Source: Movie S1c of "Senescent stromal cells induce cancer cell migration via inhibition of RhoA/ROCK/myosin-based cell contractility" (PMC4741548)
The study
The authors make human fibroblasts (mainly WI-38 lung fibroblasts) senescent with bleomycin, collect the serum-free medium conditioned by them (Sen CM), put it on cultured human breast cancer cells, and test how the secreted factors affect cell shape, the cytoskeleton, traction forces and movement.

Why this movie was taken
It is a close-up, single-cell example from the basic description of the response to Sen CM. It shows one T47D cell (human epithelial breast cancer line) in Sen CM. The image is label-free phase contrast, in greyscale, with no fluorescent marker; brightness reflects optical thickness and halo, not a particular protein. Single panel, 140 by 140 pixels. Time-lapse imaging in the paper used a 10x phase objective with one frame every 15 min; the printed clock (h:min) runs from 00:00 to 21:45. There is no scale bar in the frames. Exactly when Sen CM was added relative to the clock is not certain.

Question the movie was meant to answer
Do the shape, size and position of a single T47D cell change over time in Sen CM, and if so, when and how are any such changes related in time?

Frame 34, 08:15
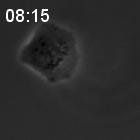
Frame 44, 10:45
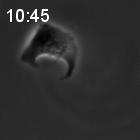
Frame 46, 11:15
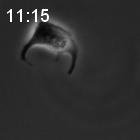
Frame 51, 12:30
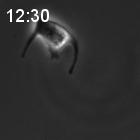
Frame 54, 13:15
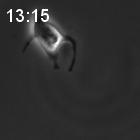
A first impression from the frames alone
The collapse may open as a hole or dewetting patch behind the old margin, not as simple peeling of the edge. At 10:30 the notch is a small, sharply curved bright arc lying at or just inside the line of the old lower margin, while the margin beside it is almost unchanged. At 10:45 and 11:00 both surviving horns carry thin feet that bend toward each other along the old margin; the one opposite the lamella continues as a faint strand until 11:15. Retraction fibres left by a peeling edge usually point along the direction of withdrawal. Strands lying along the old edge are what a thin rim would leave if an opening formed behind it and the rim then broke. Ordinary edge retraction between two adhesions remains the simpler alternative, and the sampled frames do not show a closed rim.

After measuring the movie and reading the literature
Collapsing cell shows a notch, no hole seen
When this breast cancer cell suddenly collapses, its free edge appears to bend inward between parts that stay stuck down, leaving hooked tips; no outer rim of a hole is detectable, although one of four other collapsing cells examined may have opened that way.

A spread T47D cell sits still for ten hours and then loses much of its footprint. Does the collapse open as a hole behind the edge, leaving a thin rim that snaps, or does the edge itself withdraw? The decisive test, a membrane label at short intervals, cannot be run on these files, and the pixel test is weak in frame 42, the frame that matters most.

What is seen. Frame 41 is intact. In frame 42 (10:15) a small bright patch appears beside the lower corner. Along that stretch the edge halo shifts inward, from about +1 px to about -3 px, while the margin nearer the left corner barely moves. Outside the patch intensity falls smoothly to background, and outward dips are 0 grey levels in frame 42 and 0 to 3 in frame 43. In frame 44 the mouth is empty: a strand two levels deep should raise the ridge score from 0.16 to 0.37. Against this, the patch begins 2-3 px inside the old halo line, and in frame 43 the ridge score in the mouth (0.77) exceeds empty background, probably from the flank of the bright arc. The thin feet along the old edge are real, with scores of 1 to 6 against a background limit of 0.42.

Are the feet proof of a rim? I examined four more collapse onsets in the low-magnification Sen CM movie, chosen by eye. One, a large cell, clearly opens from an existing concavity of its free edge and still becomes an undercut bay with an inward foot. Two are ambiguous at onset. One looks internal: in frame 144 a round bright patch sits inside a darker strand, 10-17 levels deep on one side and unresolved on another, and the next frame shows broken feet. So 2 of 5 onsets fit the free edge, 2 are undecided and 1 goes the other way. Two complete rings I traced formed by closure, not by opening. Ten sampled fresh-medium frames show no such event.

What is untested. That adhesions hold the shoulders is inferred from cortical vinculin in Fig 2h. Trigger and any role of RhoA were not tested.

Context. The paper reports this cell's collapse and timing in Fig 1d-f, not how the edge opens. Figs 3-6 were not opened. Holes in RhoA-inhibited endothelial cells are known (PMC5490010). For this cell, ordinary edge retraction is the best reading at about 70%; a faint or short-lived rim is not excluded.

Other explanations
1. Opening behind the margin, then rim rupture (the reader's idea): about 25% for this cell. For: patch 2-3 px inside the halo line, feet along the old edge, and 1 of 4 S1b cells (frame 144) where a round bright patch sits inside a darker outer strand, with dips of 10-17 grey levels at 195-255 degrees; the next frame shows broken feet. Against: that strand is unresolved on part of its perimeter (1-4 levels at 120-180 degrees); in the main cell the same measure outward gives 0 levels in frame 42 and 0-3 in frame 43. The decisive test, a membrane label or interference reflection at seconds to a minute, cannot be run on these files.
2. Feet are halo: under 3%. They are darker than background and persist over frames.
3. A lip or ruffle lifts first (frame 42 patch is a thickened edge) and ordinary retraction follows: possible as a first step within the best explanation; phase contrast cannot separate it.
4. Complete rings in the Sen CM movies as evidence for holes: rejected for the 2 rings traced. In S1b frames 212-228 horns curl and meet; in S3a frames 2-12 a crotch beside an existing tail is closed by the cell body.

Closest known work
PMC5490010 (opened in passages), nearest paper opened: RhoA inhibition by a bacterial C3 toxin opens transcellular tunnels in endothelial cells, called cellular dewetting, edged by an actomyosin cable; they reach about 10 um radius and reseal. Same: a spread cell with a curved opening; Sen CM also lowers RhoA activity according to the source paper. Differs: closed holes that reseal, in endothelium; here an open bay without a detectable rim and a lasting collapse in an epithelial cancer line. PMC10959525 (search abstract only): membrane mechanics of those tunnels. PMC5863766 (search abstract only): migration can begin by rear retraction. PMC4741548 (source, opened): reports the collapse itself. What is left as new is small: the undercut form of the opening in these cells, and one unproven internal-looking opening. My searches matched titles and abstracts only.

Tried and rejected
Halo position along normals to the old edge and ridge filter with injected strands and real feet as positive cases (the first ridge script failed in a check and was rerun). Circle fits and the area threshold in a check were unreliable and not used. The two traced rings looked like holes but formed by enclosure. The radial measure at S1b frames 251-252 was mis-centred (about 25 px from the patch) and is not used; those frames were judged by eye, with a block edge beside the patch. Literature searches on curved free edges, motility onset and Rho-linked arborisation gave no closer match.

